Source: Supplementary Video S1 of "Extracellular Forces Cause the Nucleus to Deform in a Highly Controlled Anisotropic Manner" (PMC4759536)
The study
The authors press on living cells above the nucleus with the tip of an atomic force microscope (AFM), film the nucleus by laser scanning confocal microscopy, and measure its area and the strain along its long and short axes. The main model is the NIH 3T3 mouse fibroblast.

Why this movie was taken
It accompanies a control on whether the nucleus changes position in the confocal volume during loading. Main panel: one nucleus in greyscale, presumably Hoechst 33342 (DNA dye), in a single confocal plane set near mid-nucleus. Inset, top left: transmitted-light view with the nucleus in blue and what appears to be the AFM cantilever. The cell is probably an untreated 3T3; the force (10 nN in the standard test) and the moment of loading are not given for this file. The printed clock runs from 0 to 27 s over 84 frames, about 0.3 s apart. Scale bar 10 µm.

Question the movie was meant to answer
What happens, if anything, to the outline, internal features and position of the nucleus when force is applied from above?

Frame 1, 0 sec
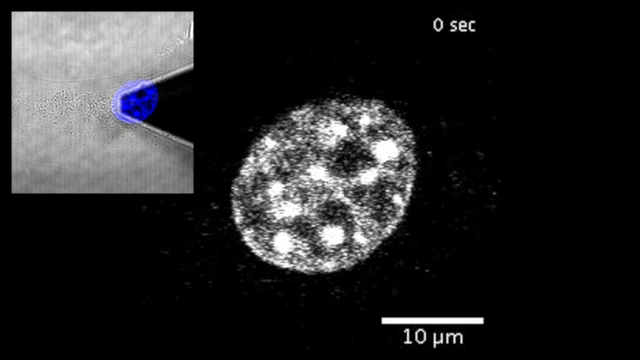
This is an interphase nucleus in an adherent, probably 3T3, cell, and its mechanics come from a lamin meshwork under the envelope, the chromatin packed inside and the cytoskeleton that anchors and flattens it. The DNA dye, presumably Hoechst, favours AT-rich DNA, so the ten or so brightest foci are most likely chromocenters, the clustered pericentromeric satellite heterochromatin typical of mouse cells. The dim pockets between them, some with chromocenters at their edges, are probably nucleoli, which are poor in DNA. A thin, denser chromatin rim follows much of the edge, as expected where heterochromatin is tethered to the lamina.

Pressing from above should load the cell cortex, any actin over the nucleus, and then the nucleus itself. If the nucleus flattens and spreads, its mid-plane outline should widen and the chromocenters move apart; if it is merely pushed down or sideways, the plane would cut a different level or all features would shift together.

At 0 s the nucleus is a smooth, slightly elongated oval, roughly 20 by 16 µm, with no folds or blebs. The cantilever's end already overlies it in the inset, but this view cannot show whether the tip is touching, so I take this as the reference state, not a proven unloaded one.

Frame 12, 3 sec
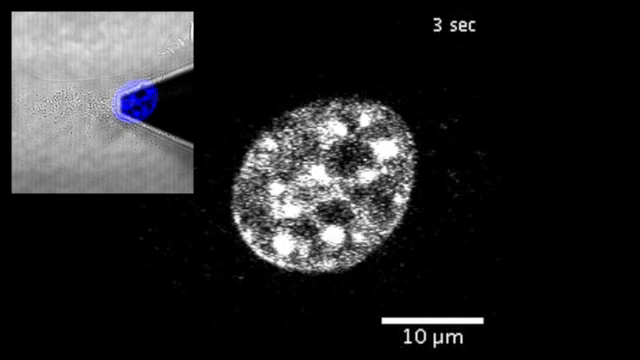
The nucleus holds its shape and internal arrangement over these 3 s. Its oval outline, the chromocenters and the DNA-poor pockets, probably nucleoli, keep the same relative positions, with no sustained widening, shared shift or spreading. The foci and pockets vary a little in brightness and edge sharpness from frame to frame but return to their earlier appearance, so this is mostly scan noise rather than chromatin reorganising.

Such steadiness is expected of a nucleus in mechanical balance. In other work, chromatin jiggles locally, typically by around a tenth of a micrometre over seconds, which would barely show here, while large heterochromatin clusters and the lamina-bound rim move little.

The cantilever looks unchanged in the inset, so either loading has not begun or a constant force is already balanced; the frames cannot separate these. The stable pattern gives a baseline for judging later strain or a change in the level being sectioned.

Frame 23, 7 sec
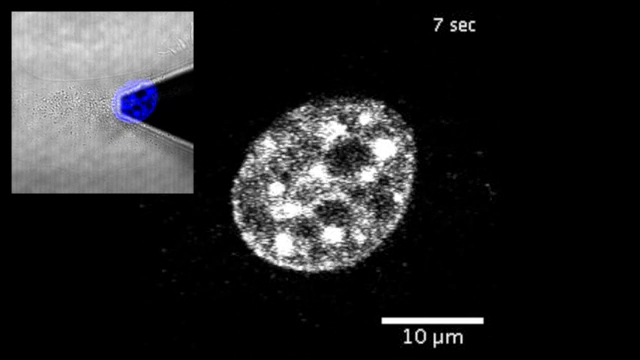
The nucleus is still holding its shape, with no sign that it is being flattened: its outline keeps the same length and width through 7 s, and the chromocenters neither spread apart nor shift together by more than about 0.1 to 0.2 µm. The lamina-bound rim stays smooth, so no visible strain is reaching the envelope in this plane.

The interior is steady too. The largest DNA-poor pocket, probably a nucleolus, keeps its contrast, and the chromocenters around it change in sharpness only as much as they do from frame to frame. Near mid-nucleus the side walls can be steep, so a small vertical shift would alter micrometre-sized foci before it altered the outline; the steady foci therefore argue against the nucleus sinking or rising through the section as well as against in-plane strain.

The cantilever looks unchanged, so these seconds still serve as a baseline, whether unloaded or under steady force.

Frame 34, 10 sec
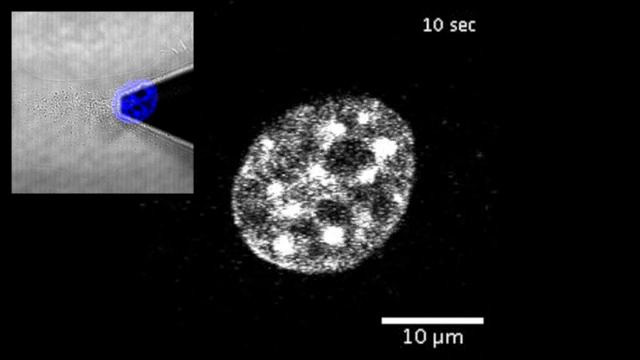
The nucleus stays in mechanical balance through 10 s: its oval outline and lamina-bound rim keep their shape, and the chromocenters hold their arrangement around the probable nucleoli. The distance between upper and lower chromocenters has changed by no more than about 0.1 µm since the start, so I do not read it as spreading.

The small heterochromatin foci near the edge flicker without settling into a new state. The faint one near the lower-right edge is hard to distinguish at 10 s, which could come from noise, local chromatin motion or a slight vertical shift. The largest chromocenters remain bright throughout, which argues against a large vertical displacement.

The lack of strain is what an unloaded nucleus would show, but a steady force already balanced by lamina, chromatin and cytoskeleton remains possible, since the cantilever looks unchanged.

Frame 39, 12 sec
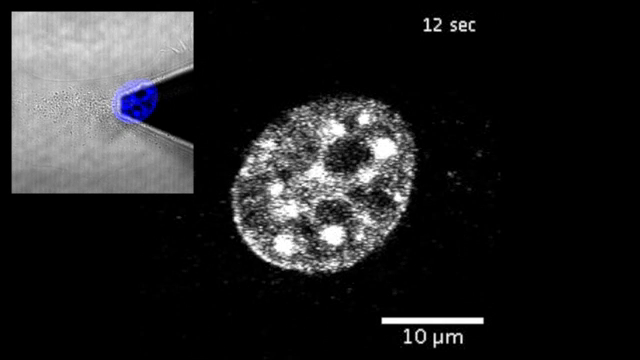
The nucleus stays in mechanical balance through 12 s: its outline keeps the same length and width, the lamina-bound rim stays smooth, and the chromocenters hold their spacing with no shared drift. No strain has built up in this plane.

The faint focus near the lower-right edge that was hard to see at 10 s is partly visible again, so its loss was flicker. The largest DNA-poor pocket, probably a nucleolus, is perhaps marginally darker at 12 s, but the difference is about the size of its ordinary variation, and the chromocenter on its lower-right border is unchanged. I therefore do not count this as displacement.

Twelve seconds without strain, recoil or creep suit a nucleus that is either unloaded or long since settled under a small force. The cantilever looks unchanged, so loading is still undetermined.

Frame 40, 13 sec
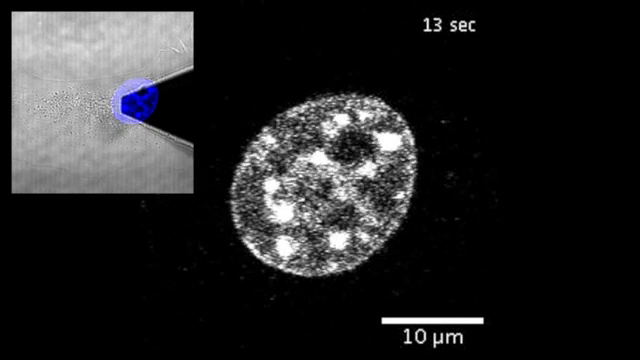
The nucleus is now deforming because, most likely, the AFM tip has pressed on it from above. Between two successive frames, about a third of a second, the chromocenters move apart: those around the upper nucleolus shift upward by about 0.6 to 1.4 µm, the lower ones downward by 0.2 to 0.5 µm, and the left pair outward by about 0.7 µm. The outline stays smooth and gains about 6% in area, roughly 2% along its long axis and 4% along its short one.

The spreading is greatest beside the middle of the nucleus, where a DNA-poorer patch opens between the parting chromocenters. This is what squeezing beneath a local indenter would do, while the lamina-bound rim, farther away, stretches less. The patch lies under the cantilever's midline a few micrometres behind its free end, where a tip usually sits.

The lower probable nucleolus loses contrast, and the upper-left edge, blurred before, turns sharp. Some interior material has therefore probably also moved vertically through the section, but a simple rigid push would not spread the foci in opposite directions.

In the same frame the cantilever's bright edge fringe thins and the shadow along its lower arm lightens, so it has changed height or tilt. The earlier seconds now look like an unloaded, or only lightly loaded, baseline.

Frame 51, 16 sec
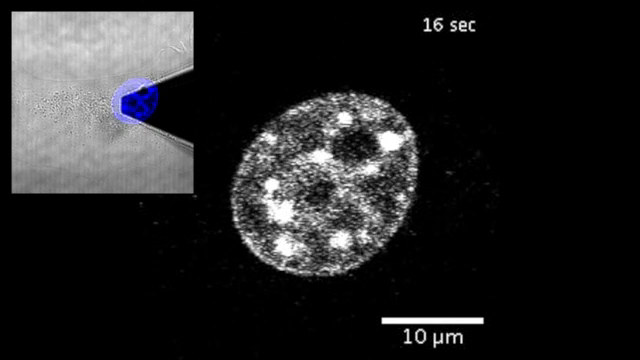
The nucleus keeps its new outline, stable to within about half a percent, while its interior goes on giving way slowly, as a viscoelastic body does under a sustained load. Most of the displacement came in a single frame at 13 s, the elastic part. Since then several chromocenters have crept a further 0.1 to 0.3 µm, mostly in the directions in which they first parted, slowing as they go.

The clearest creep is in the DNA-poor patch at the center, which darkens and roughly triples in area by 16 s. It relaxes over about 2 s. In other work nuclei of mouse fibroblasts stretch at once under a step load and then yield with a similar time of about 2 s (PMC7175345). The patch could be chromatin still being pushed aside beneath the tip, or a nucleolus sinking into the section.

The small heterochromatin focus beside the uppermost chromocenter becomes diffuse, which again suggests slight vertical settling. The cantilever's optical edge also finishes changing over these seconds and does not revert. The lack of recoil suggests the force remains on, although lasting deformation after release cannot yet be excluded.

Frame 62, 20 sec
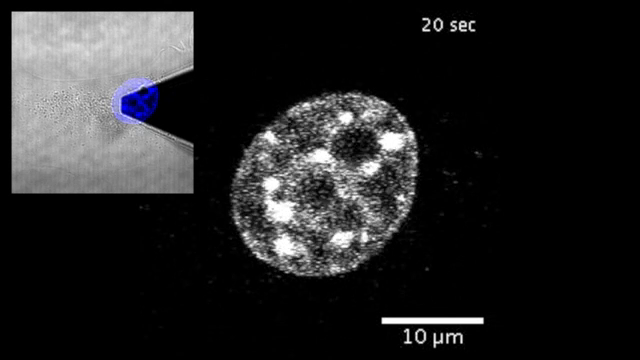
The nucleus remains in its deformed state through 20 s, with lamina, chromatin and cytoskeleton apparently balancing a sustained load. The outline stays smooth and keeps its length and width, and most chromocenters stay within about 0.1 µm of their 16 s positions, so the slow spreading I noted at 16 s has nearly run out. Neither recoil nor further in-plane spreading is visible, which fits a fast, mostly elastic response, a short viscous tail and then a hold.

The central DNA-poor pocket still broadens and darkens a little, but the change is much smaller than before and is levelling off. Together with the steady outline, this suggests that chromatin beneath the tip, or slow vertical settling of the interior, is reaching its end point. Local chromatin motion or focus drift could add to it. The chromocenter near the lower edge and the small focus beside it look irregular or sharper in single frames and then revert, so I take that as flicker.

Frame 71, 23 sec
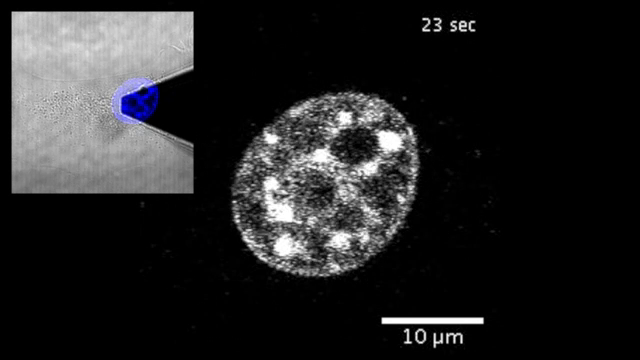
The nucleus stays in its deformed state through 23 s, again without recoil or creep in the plane: the outline keeps its length and width, the lamina-bound rim stays smooth, and most chromocenters keep their positions to within about 0.1 µm. Lamina, chromatin and cytoskeleton are probably still balancing a sustained load, now for about 10 s.

The interior has also stopped changing. The central DNA-poor pocket holds its size and darkness, so the slow yielding that followed loading is over as far as this plane can show. The two left chromocenters stay linked by a band curving around a small DNA-poor gap; the link has been there since the nucleus was deformed at 13 s and only flickers in brightness, so it is not a sign of chromocenters fusing. More likely the load brought this arrangement into the section. A nucleus flowing steadily under force would keep spreading, so at this load the structure behaves as a solid on the scale of seconds.

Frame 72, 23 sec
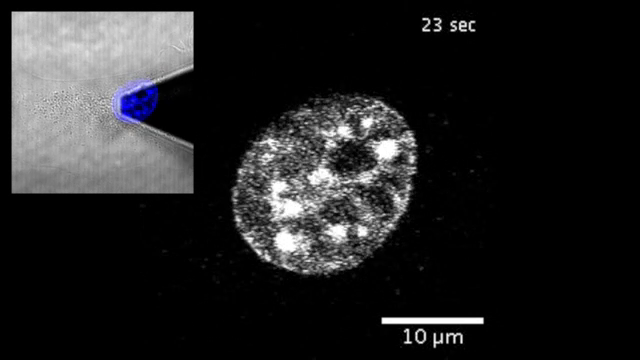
The nucleus is recoiling, most likely because the AFM tip has just lifted. Between two successive frames the chromocenters move back toward the middle: those around the upper nucleolus shift downward by about 0.8 to 1.9 µm, the lower ones upward by roughly 0.5 to 0.8 µm, and the left pair inward by about 0.7 µm. The outline loses about 7% of its area, all it had gained at 13 s. In the same frame the cantilever's edge fringe broadens and the shadow along its lower arm returns, as before loading, so the force has very probably come off.

Such a fast reversal shows that lamina, chromatin and cytoskeleton stored most of the deformation elastically. Chromatin displaced inside nuclei by other means also springs back within about a second (PMC10786458).

The recoil goes too far: the upper chromocenters stop about 0.1 to 0.5 µm below, and the lower ones about 0.3 to 0.4 µm above, where they sat before loading. The section level probably changes too. A focus reappears near the upper edge, the upper-left focus fades, the central pocket vanishes, the lower nucleolus returns and the upper-left rim blurs more than before loading. Tip adhesion pulling the nucleus up, a tilt, or fluid squeezed out during loading could each explain the overshoot.

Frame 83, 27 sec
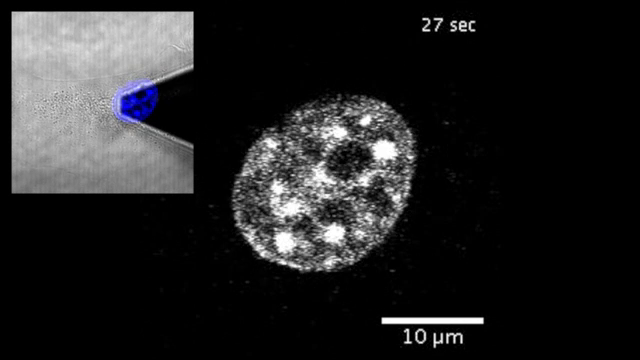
The nucleus finishes its recoil and settles in a state slightly narrower than the one it started from. Its outline shrinks by a further 2% in area, mostly within a second of release, drawing in along the lower edge by about 0.2 µm, and then holds. It ends about 3% smaller than before loading, through loss of width rather than length.

The chromocenters move little after the snap-back, mostly under 0.3 µm and about 0.6 µm for one above the upper probable nucleolus. Those near the lower edge give back part of their overshoot, but the gap across the middle of the nucleus stays about 0.5 µm shorter than before loading. A weak viscous tail could do this, but so could a different level or tilt. The upper-left edge is still more blurred than before loading, so the section has probably not returned to the same level there.

The upper-left focus is back by 24 s, the small focus beside the lower chromocenter fades and the one at the nucleus's center becomes more diffuse.

Overall, the response looks mostly elastic: chromatin spread within one frame, yielded a little for a few seconds, held until 23 s, then recoiled within one frame and slightly overshot. One plane cannot measure the nucleus's height, so a real volume loss cannot be told from a change of section.

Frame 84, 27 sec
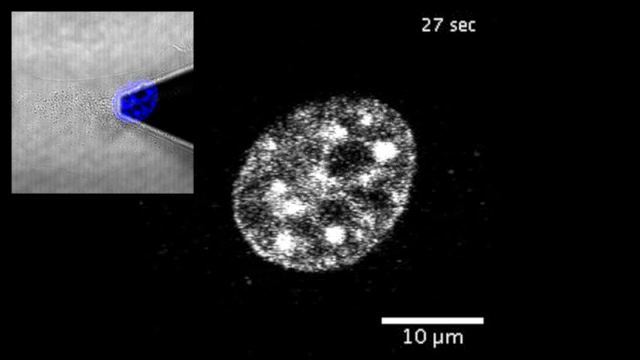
The nucleus rests in its settled state after release, with no further recoil visible over this last fraction of a second. Most chromocenters stay within about 0.1 to 0.2 µm, and the length and width of the outline hold, still slightly narrower than before loading.

The upper chromocenter of the left pair looks rounder and the topmost focus more diffuse, while a shallow dip in the upper-left rim is no longer evident. One frame cannot separate these from scan noise. That rim stays fainter and more blurred than the lower one, probably because the envelope slopes more gently there, which would make it sensitive to small vertical shifts.

The steadiness suggests that any remaining viscous relaxation is too slow or small to see here, but the movie ends only a few seconds after the inferred release, so whether the nucleus later regains its full width is untested.

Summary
The nucleus resists pressure through its lamina, packed chromatin and cytoskeletal attachments. From 0 to 12 s it kept its shape and chromocenter pattern, with only flicker. At about 13 s, within one frame (a third of a second), its interior spread: the chromocenters around the upper probable nucleolus moved up by 0.6 to 1.4 µm, those near the lower edge down by 0.2 to 0.5 µm and the left pair outward by about 0.7 µm. The outline gained about 6% in area, more across its short axis (4%) than its long one (2%). The interior then crept a further 0.1 to 0.3 µm over about 2 s and held until 23 s. There it sprang back within one frame and slightly overshot: the outline ended about 3% smaller than at the start, and the chromocenters lay up to about 0.5 µm inside their first positions.

The inset supports loading and release. The cantilever's edge fringe thins and the shadow along its arm lightens in the same frame as the spreading, and both revert in the same frame as the recoil. The mechanics therefore look mostly elastic, although the force itself is not shown.

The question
The movie answers this partly. The outline widens slightly and smoothly under the inferred load, then narrows to a little below its first size (compare 10, 16 and 27 s). Internal features spread much more and largely recover. The center of the outline moves only about 0.1 to 0.2 µm, so lateral displacement is small.

Vertical position is not settled. At 16 and 23 s the lower nucleolus fades, a central pocket appears, a small upper focus is diffuse and the upper-left rim is sharper. By 27 s most of this has reversed, but the upper-left rim is more blurred than before loading. Some material therefore probably crossed the optical section, and part of the apparent widening, and of the final narrowing, could come from cutting a different level. A single plane cannot separate this from flattening or from volume loss.

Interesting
First, the chromocenters around the upper nucleolus move almost as a unit, their mutual distances changing by less than 10%, while gaps across the middle of the nucleus grow by about 30 to 50%. Nucleoli with attached heterochromatin may be stiffer than the chromatin between them; in 3T3 nuclei deformed by local heating, nucleoli resisted strain and were anchored to nearby heterochromatin (PMC10786458). Distance from the tip could give the same pattern. Labelling nucleoli and mapping strain in fast 3D stacks, with the tip at different sites, would test it.

Second, the central DNA-poor pocket opens in the frame of loading, at the middle of the spreading, grows for several seconds and vanishes on release. It could be a nucleolus entering the plane or chromatin displaced beneath the tip. The appearance is clear, but the cause is a guess. A nucleolar marker and side-view imaging would distinguish them.

Third, the response has two speeds, a jump within one frame and a small creep over about 2 s, close to the time reported for other nuclei (PMC7175345). Stretching of isolated nuclei suggests that chromatin dominates at strains below about 30% (PMC5973264), so chromatin may store much of the energy here. The overshoot on release is measurable but unexplained: tip adhesion, fluid loss or a shift of the section are all possible. Longer recordings with lamina and height measured, after lamin A/C depletion or chromatin decompaction, would test this.

